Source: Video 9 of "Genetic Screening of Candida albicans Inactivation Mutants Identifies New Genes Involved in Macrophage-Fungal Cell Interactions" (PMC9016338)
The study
The authors mix the fungus Candida albicans with cultured macrophages, film them live, and count fungal cells taken up over time. They first screen a library of conditional mutants, then compare selected deletion mutants with the wild type, either mixed in one well or in separate wells.

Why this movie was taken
It is the wild-type reference of the separate-culture experiments, to be set beside a movie of a deletion mutant (kre1) filmed alone with macrophages. Only one fungal strain is present: CAI4 wild type expressing a red fluorescent protein (RFP, mCherry; red). The macrophages are the mouse line RAW 264.7; they carry no fluorescent label and are seen in transmitted light (grey). Single panel, 40X objective, 37 °C and 5% CO2. The recording lasts 4 h in 49 frames, so about 5 min per frame if evenly spaced. No clock or scale bar is visible in the first and last frames.

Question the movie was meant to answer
How do wild-type fungal cells and macrophages interact over 4 h, are fungal cells taken up and when, and how do the shapes of both cell types change?

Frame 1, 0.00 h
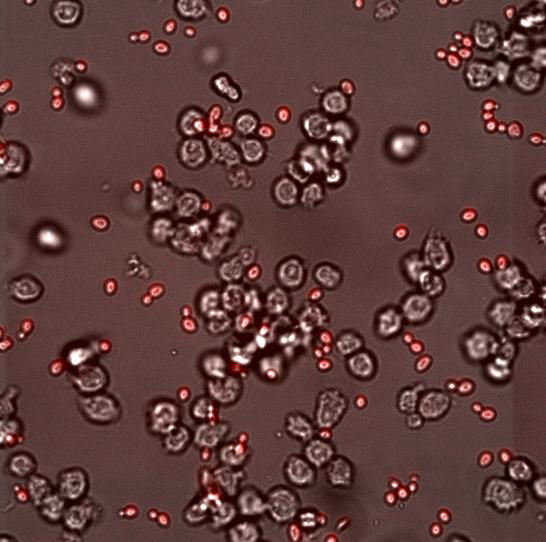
The system is a contest between a phagocyte and a fungus that can change shape. RAW 264.7 macrophages are known to recognise *Candida* through wall sugars: Dectin-1 binds β-1,3-glucan, while other lectin receptors bind the outer mannans. Binding triggers actin-driven engulfment, and the phagosome then matures and acidifies. *Candida*, for its part, is known to switch from yeast to hyphae at 37 °C, especially with serum and CO2, and hyphae can outgrow or pierce a macrophage. This wild type sets the baseline for kre1, a mutant expected to have altered wall β-1,6-glucan, so uptake timing and shape are the readouts.

At the start the fungus is in its yeast form: the RFP-expressing cells are small ovals, many with a smaller attached bud or in short clusters, so they were dividing, and I see no clear germ tubes. Most macrophages are rounded and gathered in clumps, with little spreading, though one extends fine spiky protrusions and others have ruffled edges. A few blurred, bright bodies are probably cells not yet settled. Most yeasts lie free between macrophages. Some touch or overlap them, particularly within clumps, but one transmitted-light plane cannot tell whether these are engulfed, bound or merely lying above or below.

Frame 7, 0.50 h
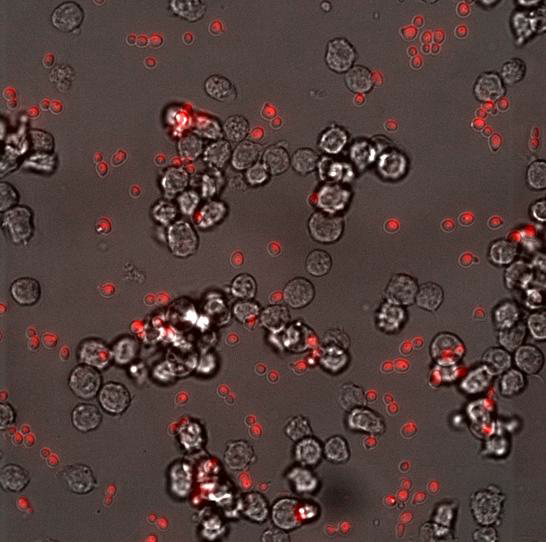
The macrophages are now foraging, and contact with yeast is turning into capture. Over half an hour they crawl and regroup while free yeasts shift little: the upper and left-hand clumps loosen and partly join, and single cells move into gaps. This mobility, presumably actin-driven, matters because the yeasts cannot swim. RFP signal is increasingly gathered within macrophage clumps, and a few individual macrophages, notably one in the right-hand group, now show yeast-sized signal inside their outlines. These are probably early engulfments, although one plane cannot exclude yeasts bound above or below.

The blurred bodies seen at the start are gone from view, consistent with cells settling. Most macrophages remain rounded rather than spread. Most free yeasts are still oval, budded or clustered, but the filament programme is just starting to show: an isolated yeast at the far right has a nub at 0.42 h that is a short, narrow outgrowth by 0.50 h, without touching a macrophage. A focus shift makes outlines thinner, so I would not read that as flattening.

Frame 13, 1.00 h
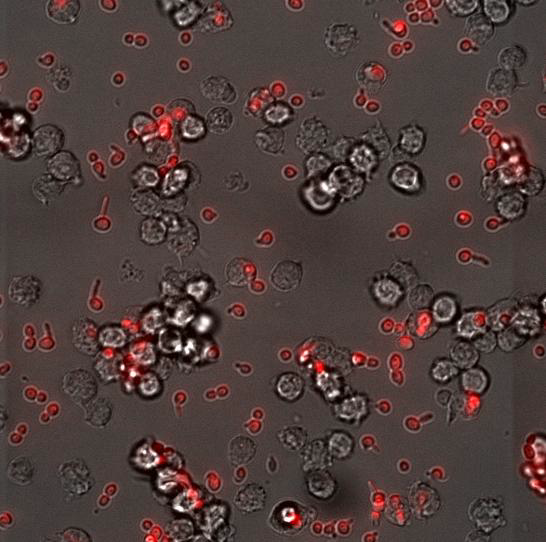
The fungus's yeast-to-hypha switch is now spreading while capture continues. The far-right yeast that had budded out a narrow stub is a plain germ tube by 0.58 h, and from about 0.75 h other free yeasts push out narrow, straight-sided tubes; by 1.00 h the longest exceed the length of the mother cell. Other yeasts have only short pegs or remain budded, so the switch is not synchronous. Because isolated cells germinate, macrophage contact is not required; warmth, CO2 and probably medium signals suffice. In *Candida*, such tubes are known to grow by polarised secretion at the tip. Their weaker RFP signal probably reflects thinness or vacuole-filled interiors.

More macrophages, including isolated ones, now carry RFP signal within their outlines, and near the upper centre macrophages have reached a previously free yeast group, supporting uptake as they forage. At the left edge of the central clump, one takes in two round, ungerminated yeasts between 0.83 and 0.92 h. Several macrophages look flatter and more granular, with ragged edges, suggesting spreading and ruffling, though focus may contribute. Whether internalised yeasts are also germinating cannot be resolved inside the clumps. Elongation matters because longer cells are generally harder to engulf completely.

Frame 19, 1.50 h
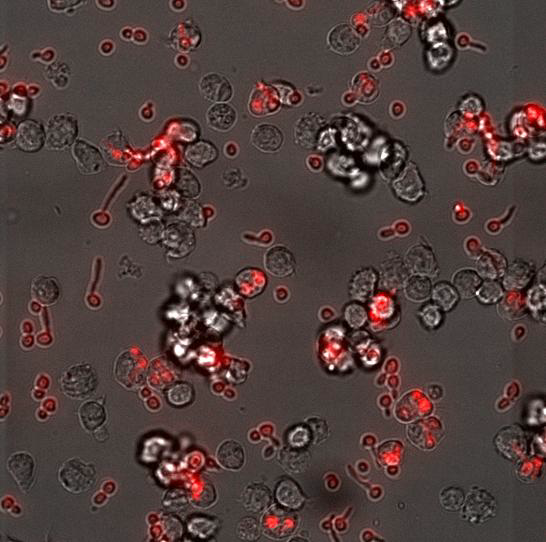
Uptake is now outpacing escape: macrophages are clearing yeast groups and carrying several fungi each, while the uncaptured fungi keep elongating. Macrophages have moved onto the free yeast group near the upper edge and the chain at upper right, and RFP now sits among and inside them. Individual macrophages in the lower right and beside the central clump hold several compact RFP bodies, too many to suggest a single chance overlap. They remain rounded and mobile, and two loaded cells have left the central clump, so cargo has not stopped migration.

Two isolated germ tubes on the left have lengthened steadily without macrophage contact, the upper one roughly doubling. They stay straight and narrow, consistent with continued tip-directed growth. Many neighbours remain budded yeast, so commitment is still uneven. At the far left and far right, macrophages have reached the tips of two other tubes; the far-right one already covers much of its tube, leaving the mother cell outside. A loaded macrophage right of centre has a first short RFP stub at its edge from 1.42 h, perhaps a fungus elongating inside it. Stacked, out-of-focus clumps could hide more.

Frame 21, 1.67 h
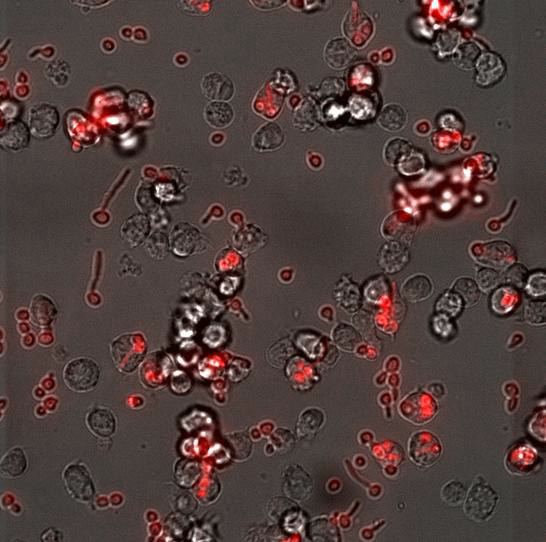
Macrophages are now taking on germinated fungi as well as yeasts, and part of the fungal load appears to be filamentous. At the far right, the macrophage that met a germ tube tip-first has advanced over the whole tube by 1.67 h, with the mother cell at one end of its stretched outline. Nearby, a macrophage contacts a yeast with a short projection; that fungus is no longer visible free, though a raised, RFP-loaded aggregate moving in partly obscures the spot. At the far left, the macrophage previously at another germ tube's tip now covers most of the tube while the mother cell remains outside, and one above the central clump holds a third tube in the same way: tip-first engulfment in progress, or overlap.

Straight RFP streaks appear within or projecting from several macrophages, and one near the upper edge is drawn into a teardrop along its streak. Uptake of existing tubes could cause this, but the streaked cell left of the central clump is probably the one that earlier took in two round yeasts, which favours germination inside the macrophage. The two isolated left tubes lengthen only slightly, so capture changes faster than growth here.

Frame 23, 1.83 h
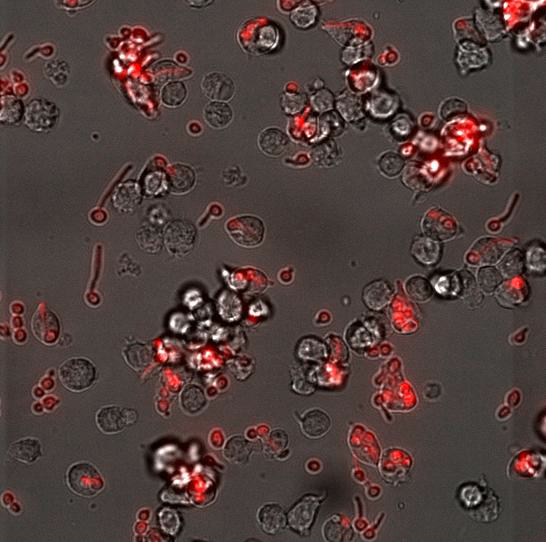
Macrophages now complete several captures within about 10 to 15 min, of germinated fungi as well as yeasts, and swallowing them is reshaping the macrophages. At the far left, the fungus still half outside at 1.67 h lies wholly within the macrophage by 1.75 h, mother cell at one pole and tube along the long axis, so that covering was real tip-first engulfment. Above the central clump, another macrophage has drawn in a mother cell after its tube and is rounded around both by 1.83 h. At right, the fungus with a short projection now sits, tube and all, inside a rounded macrophage. At lower left, a macrophage touching a budded pair at 1.67 h holds half of it at 1.75 h and all of it at 1.83 h.

Another, below the right-hand group and already loaded, stretches along a yeast chain, now apparently surrounding part of it. This fits actin-driven membrane following the target's length, so chains take more membrane than single yeasts.

The streak along the elongated far-right macrophage is the germ tube it took in. Straight rods also project from the upper-left clump after it reached a free yeast group. Free tubes lengthen only slightly in 10 min. No macrophage visibly bursts.

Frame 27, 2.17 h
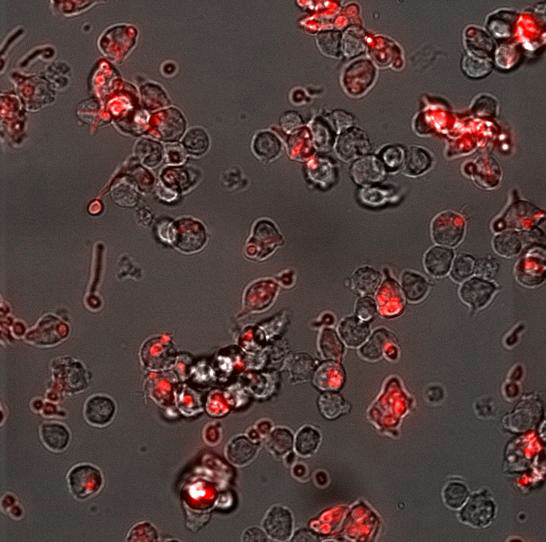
Germ tubes are not yet protecting the fungus: macrophages now seize free filaments faster than these lengthen. Left of centre, a macrophage touches a germ tube's tip by 1.92 h; by 2.00 h the free fungus is gone and RFP lies in the macrophage there, consistent with tip-first engulfment. At right, another macrophage covers most of a longer tube by 2.17 h and tapers along it, with the mother cell at its edge. The uncontacted tube at left barely grows.

Cargo and host move as one: the far-left macrophage, with mother cell and tube spanning it, swings through most of a right angle by 2.00 h and then shortens. The macrophage wrapping a yeast chain becomes angular as formerly projecting fungi fall largely within its outline, suggesting membrane and cortex stretched over stiff cargo. The upper-left yeast mass is now mostly among loaded macrophages. Contact alone is insufficient, though: the chain between two macrophages below the central clump stays largely exposed.

The longer left tube, free until now with a macrophage merely alongside it, bends at its far end into a macrophage by 2.17 h, perhaps pulled. I see no clear rupture.

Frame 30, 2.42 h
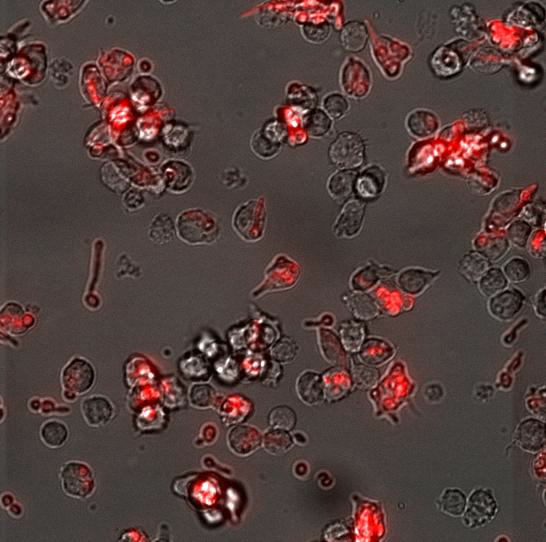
Macrophages are mopping up the fungi within reach, and they pull prey in as well as crawl onto it. At left, the germ tube that had bent into a macrophage is reeled in: its mother cell shifts about three yeast widths toward the clump by 2.25 h, and by 2.42 h it rests against a second macrophage. This supports pulling, probably by actin-myosin force, although the mother cell is not shown to be inside. Near the centre, a spindle-shaped, already loaded macrophage has a budded yeast on its edge by 2.33 h; by 2.42 h no separate yeast is left and the cell has become a teardrop. Contact can also resolve late: the previously exposed chain below the central clump is gone, with RFP now in the adjacent macrophages.

Load remains uneven, since many macrophages are empty. Several loaded cells taper along straight RFP streaks, which could be internal growth or cargo realignment. One heavily loaded cell at right loses a clear outline around its RFP bodies, but overlap prevents calling this lysis. Free fungi differ: the isolated left tube lengthens only slightly, while one at far right and one in the lower-left group elongate visibly.

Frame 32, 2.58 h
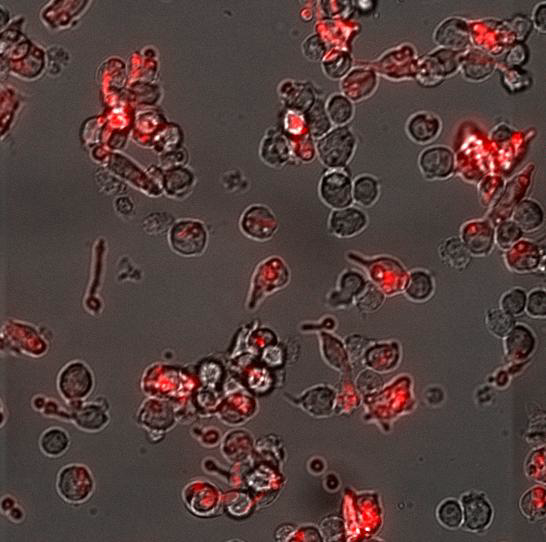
Macrophages are now rearranging the fungi they hold while still seizing new ones. The clearest case is the isolated macrophage above the central clump. Its RFP streak stretched it into a teardrop at 2.42 h, but it is lemon-shaped by 2.50 h and nearly round by 2.58 h, with the streak turned and lying across its interior. This favours reversible accommodation over piercing growth: probably cortical tension and cytoskeletal forces turn the rod, provided it fits. Other loaded macrophages keep long tails, so the outcome varies.

Capture continues, often at germ-tube tips. At far right, a macrophage moves onto a short free filament, which is no longer separately visible, and now touches a second one. At lower left, another crawls onto a germ tube's tip, leaving its mother cell exposed; engulfment there is not yet shown. A germ tube between the central spindle-shaped macrophage and the clump remains free despite close contact. The isolated left tube barely lengthens, and I see no clear macrophage rupture.

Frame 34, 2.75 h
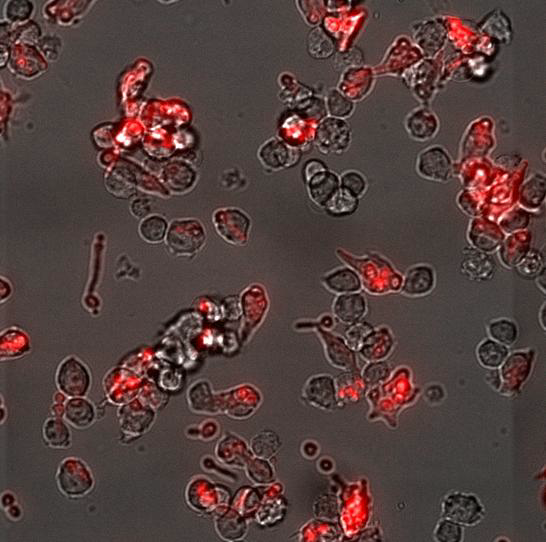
Macrophages keep converting contact into capture, and fungi they already hold keep reshaping them. At far right, the macrophage touching a second germ tube stretches along it by 2.67 h. By 2.75 h the filament is no longer separately visible, and the macrophage is angular with RFP across its body, consistent with engulfment within 10 min. At lower left, the tip-held germ tube is swung and drawn between three macrophages, with part still exposed: active pulling, and perhaps competition for one target.

Rounding around a rod was not lasting, which qualifies my earlier note: the isolated macrophage becomes angular again, its streak now along its long axis. Cell crawling and cargo stiffness probably keep trading off.

Loaded macrophages remain motile. One leaves the right-hand aggregate and rejoins it, while the central teardrop reaches the central clump. The isolated left tube is still growing, and at both ends: its mother cell carries a small second outgrowth opposite the tube by 2.67 h, and the tube tip creeps forward beyond a faint constriction. I see no clear rupture, though stacked aggregates could hide it.

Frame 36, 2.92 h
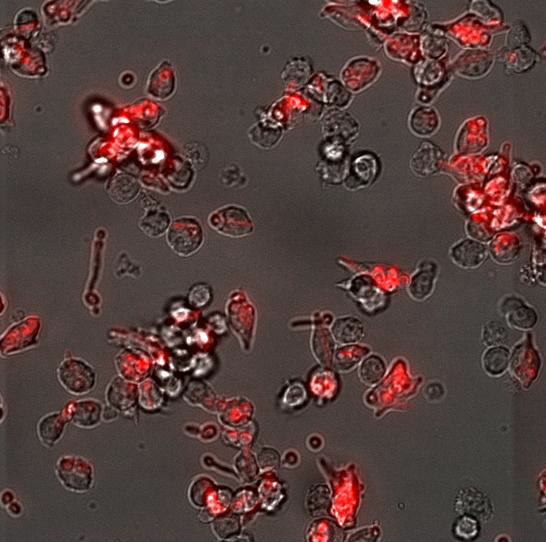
Macrophages are now mostly handling their catch, and the stiff fungi inside or attached to them keep setting their shape. In the isolated macrophage above the central clump, an end bulges at 2.83 h; by 2.92 h a straight RFP streak spans a lemon-shaped cell, with a round yeast body at one end. This is one germinated fungus bracing the macrophage lengthwise. It was about 30% shorter when swallowed, so growth inside is likely as well as realignment. The far-right macrophage that took filaments also lengthens into a spindle.

At lower left, two macrophages stretch toward the shared fungus, drawing it into a compact mass between them, as expected if both pull while neither can finish engulfment. A third, loaded one beside them has an RFP tip poking through its outline.

Contact is not always capture: germ tubes near the centre and lower centre stay exposed beside macrophages. Above the upper-left clump, a yeast that was free at 2.67 h and covered at 2.75 h is exposed again by 2.83 h, so the loaded macrophage had only overlapped it. The isolated left tube continues to lengthen slowly and its basal outgrowth enlarges. I see no clear rupture.

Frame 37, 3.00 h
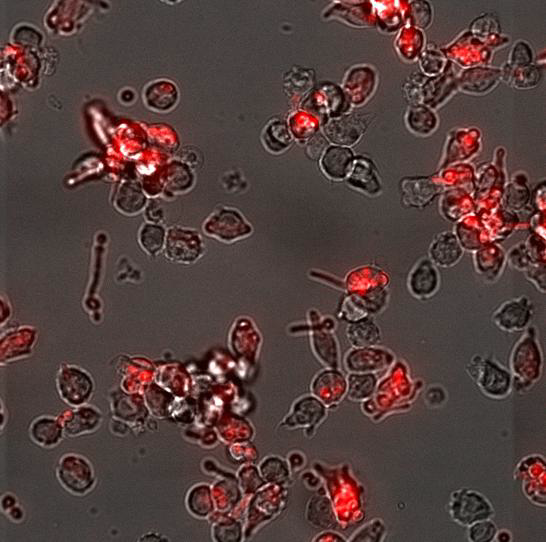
Macrophages keep crawling and consolidating their catch, but fungi held only in part are pushing out of them. The loaded macrophage right of centre rounds into an oval over its cluster of yeast bodies, while a straight germ tube longer than the cell is wide juts out from it. The same macrophage has carried a stub or tail since about 1.5 h, only about half a macrophage diameter long at 2.25 h. Slow hyphal growth from a partly enclosed fungus is therefore probable, while the last five minutes mainly bare it as the membrane rounds up. In other work, macrophage membrane has been filmed retracting along a growing hypha without lysis [PMC3430864].

In the lower centre, two free yeasts shift beside a heavily loaded macrophage's projections, one now near its side, but neither is taken.

Cargo does not fix shape: the loaded macrophage above the upper-left clump rounds up beside its still-free yeast neighbour, and the central spindle-shaped one shortens its tail as it joins the central clump. The isolated left tube changes little in 5 min, and I see no clear rupture.

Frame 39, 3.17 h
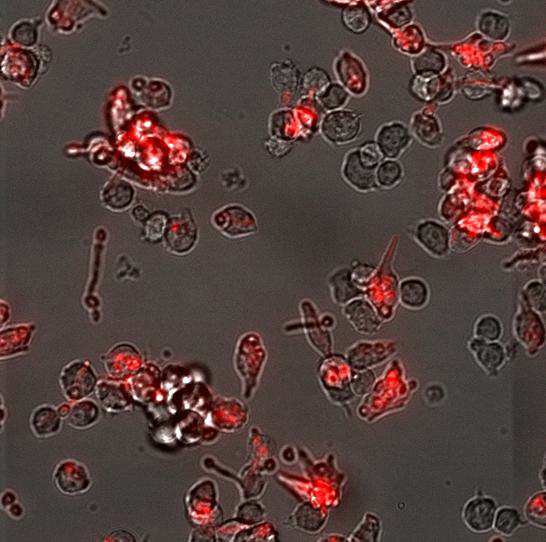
Macrophages are repositioning rigid cargo and tightening into groups, while some contacts still fail to become captures. Right of centre, the macrophage with the jutting germ tube swings it through roughly a right angle within 5 min. By 3.17 h its outline tapers along the tube's base, where RFP is now clearer, probably as actin-driven membrane advances along a target not yet fully enclosed. The right-hand group draws in its projections and becomes compact, which suggests adhesion and contraction but hides the fate of its fungi.

In the lower centre, two yeast bodies still lie free beside the heavily loaded macrophage at 3.08 h. By 3.17 h a smaller, RFP-carrying macrophage has stretched to touch one. The heavily loaded macrophage grows spikier, with four or five rod-like points where it had two or three half an hour ago, probably hyphae lengthening inside it and propping out its membrane, though I see no clear rupture.

A macrophage also contacts the free yeast above the upper-left clump, but engulfment is unproven. Another macrophage keeps crossing a central germ tube without enclosing it, and the isolated left tube changes little.

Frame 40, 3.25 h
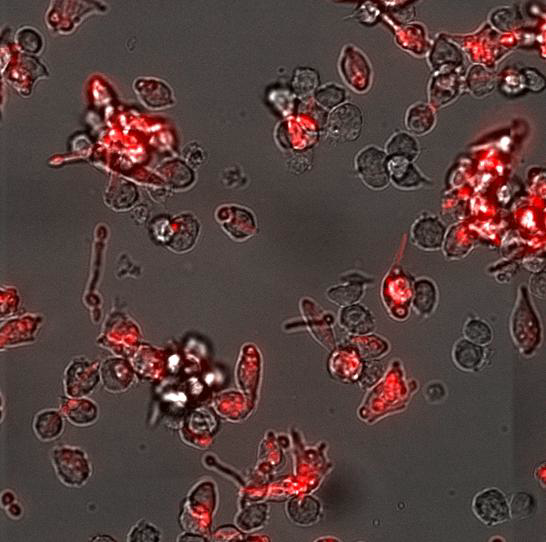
Macrophages are still struggling to turn lingering contacts into captures. Above the upper-left clump, the yeast in contact with a macrophage is no longer seen free, and that cell is now lemon-shaped. The RFP inside it was there before this contact, however, so uptake is unproven and the yeast may lie hidden at the clump's edge.

In the lower centre, one disputed yeast now lies against or inside the smaller macrophage, with clearer RFP. The other sits between this cell and the heavily loaded one, whose long RFP-filled projection has swung across to the smaller cell's base. Both macrophages are probably pulling, and five minutes makes reorientation likelier than new hyphal growth.

Right of centre, the macrophage rounds up and leaves its germ tube as a thin projection, so the membrane advance I suggested at 3.17 h was not sustained. The right-hand group's compaction was also brief, since it now extends a tapered projection.

At lower left, a loaded macrophage whose RFP streak reaches through its edge becomes dark and uneven along its rim.

A teardrop macrophage joins a loaded neighbour at the central clump. The crossed central germ tube is well over half as long again as at 2.33 h, so it kept growing while uneaten. I see no clear rupture.

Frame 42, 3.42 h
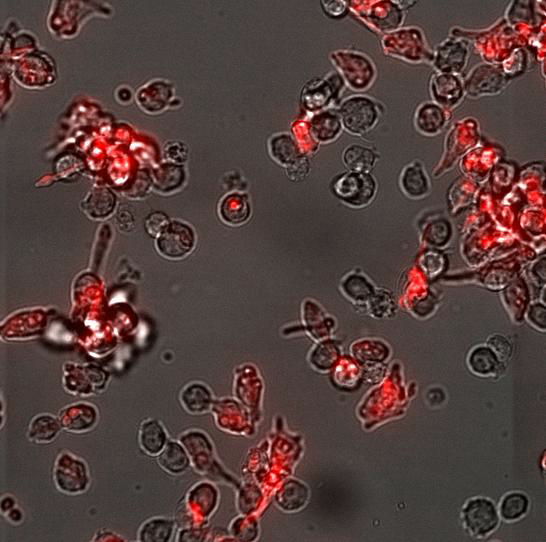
Macrophages have now reached one of the last isolated filaments, so its earlier freedom reflected lack of contact rather than resistance. A loaded macrophage from the central clump meets the budded base of the left germ tube by 3.33 h and covers about half of it by 3.42 h. The free tip hardly moves, so the macrophage advanced over the tube; engulfment is partial or still only overlap.

One host cell looks damaged. At lower left, the loaded macrophage whose RFP streak had reached through its edge loses its smooth outline at 3.33 h and is dark and knobbly by 3.42 h, while its neighbours stay smooth. Blebbing and death are likely, but no viability dye reports it.

In the lower centre, another macrophage covers an exposed mother cell and tapers along its tube, probably capturing it from the base. Right of centre, an empty macrophage contacts the jutting tube's far end, and a stretched, loaded cell from the right-hand group reaches the ragged holder; crowding prevents calling that lysis.

The isolated macrophage above the central clump rounds up as its RFP streak becomes a compact spot, probably a rod tipping end-on. The yeast above the upper-left clump is in view at the clump's edge at 3.33 h and free at 3.42 h.

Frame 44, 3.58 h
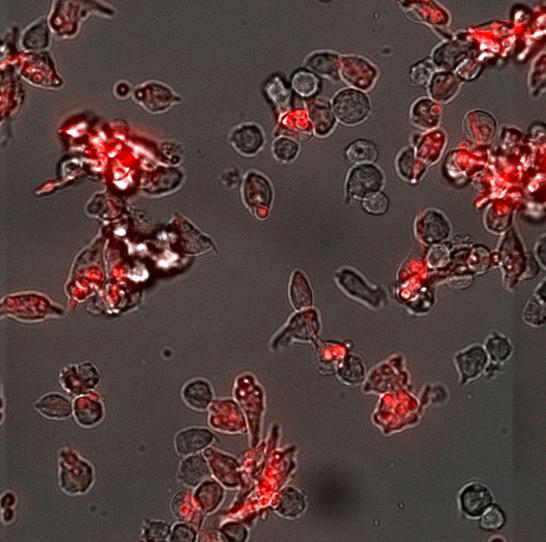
Macrophages are now closing over the last long filaments, so length has slowed engulfment rather than prevented it. At left, the germ tube touches a macrophage at its tip by 3.50 h, with its base already held. By 3.58 h it is no longer separately visible and the macrophages there are spread and angular, though overlap could hide it. Near the centre, the germ tube that a spindle-shaped macrophage had crossed for half an hour is taken by a different cell: an empty macrophage lying beside it at 3.42 h covers it by 3.50 h and is pulled to a taper along it. The crossing cell, already loaded and with its tail tied to a loaded neighbour, never closed on it. In the lower centre, the cell stretched over a tube becomes a compact, RFP-carrying oval, consistent with completed base-first capture.

Right of centre, the empty cell sits on the jutting tube's far end without enclosing it. The loaded holder regained a smooth outline at 3.50 h, so its earlier raggedness was probably not lysis. At lower left, the dark, knobbly macrophage has not recovered.

The isolated macrophage becomes lemon-shaped again, with a yeast body bulging one end, supporting the guess that its rod had tipped end-on. The yeast above the upper-left clump and a lower-left budded pair remain free.

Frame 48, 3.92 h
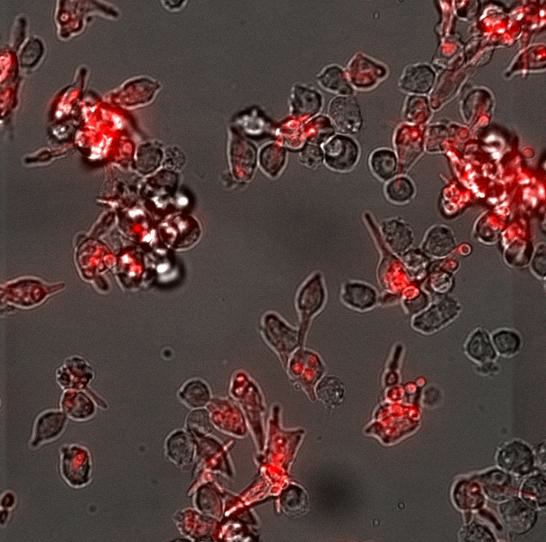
Macrophages keep gathering, but their hold on long or multi-celled fungi is often incomplete. The stubborn yeast above the upper-left clump touches its neighbouring macrophage by 3.67 h, rides on its edge at 3.75 h, and is no longer separate at 3.83 h. That macrophage then joins the clump with no yeast left behind, so capture is likely, though overlap remains possible.

The angular macrophage that had wrapped a yeast chain, below the right-hand group, does the opposite. A second loaded macrophage lies against it at 3.58 h; at 3.67 h the first has drawn down and only a small round outline remains of the second, leaving a filament with its mother cell and several yeast bodies exposed. Retraction, partial release or collapse of the second cell all fit; such sudden outgrowth does not. Right of centre, the jutting tube is largely bare again by 3.92 h, and the stretched, loaded cell that came from the right-hand group shows yeast bodies at its far end.

The knobbly macrophage at lower left stays knobbly with a filament lying bare beside it, consistent with death. Near the centre, two macrophages end with long tails converging on a loaded neighbour, probably shaped by shared cargo or adhesion. The isolated rod-bearing macrophage joins the upper-central group, while the lower-left budded pair stays free and yeast-shaped.

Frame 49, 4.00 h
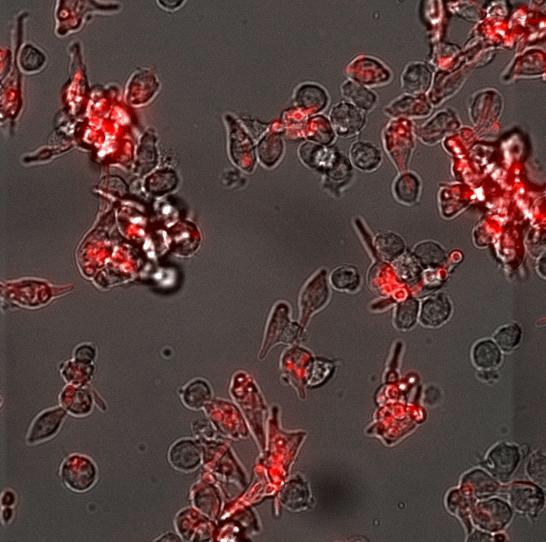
Macrophages end the recording still motile and still reshaping around stiff fungi, with uptake extensive but incomplete. In the right-hand area, a loaded macrophage's RFP streak runs down its tail and now shows within the round, otherwise empty neighbour at the tip. One filament probably spans both cells, each holding an end, though overlap is possible. Shape remains reversible: the isolated loaded cell at lower left goes from box-like to round, and another beside the upper-left clump shortens from teardrop to oval.

One correction: near the centre, a macrophage swings its tail away from the loaded neighbour, so at least that tail was not fixed there by shared cargo; a transient adhesion fits better.

Incomplete captures persist right of centre, where a tube juts from its holder, and below it, where a filament and yeast bodies stand clear of the angular macrophage. The lower-left budded pair stays free and yeast-shaped, so this wild type neither germinated uniformly nor was fully cleared. The knobbly macrophage at lower left has kept that form since 3.42 h and is probably dead; no other cell clearly ruptures, but dense aggregates could hide it.

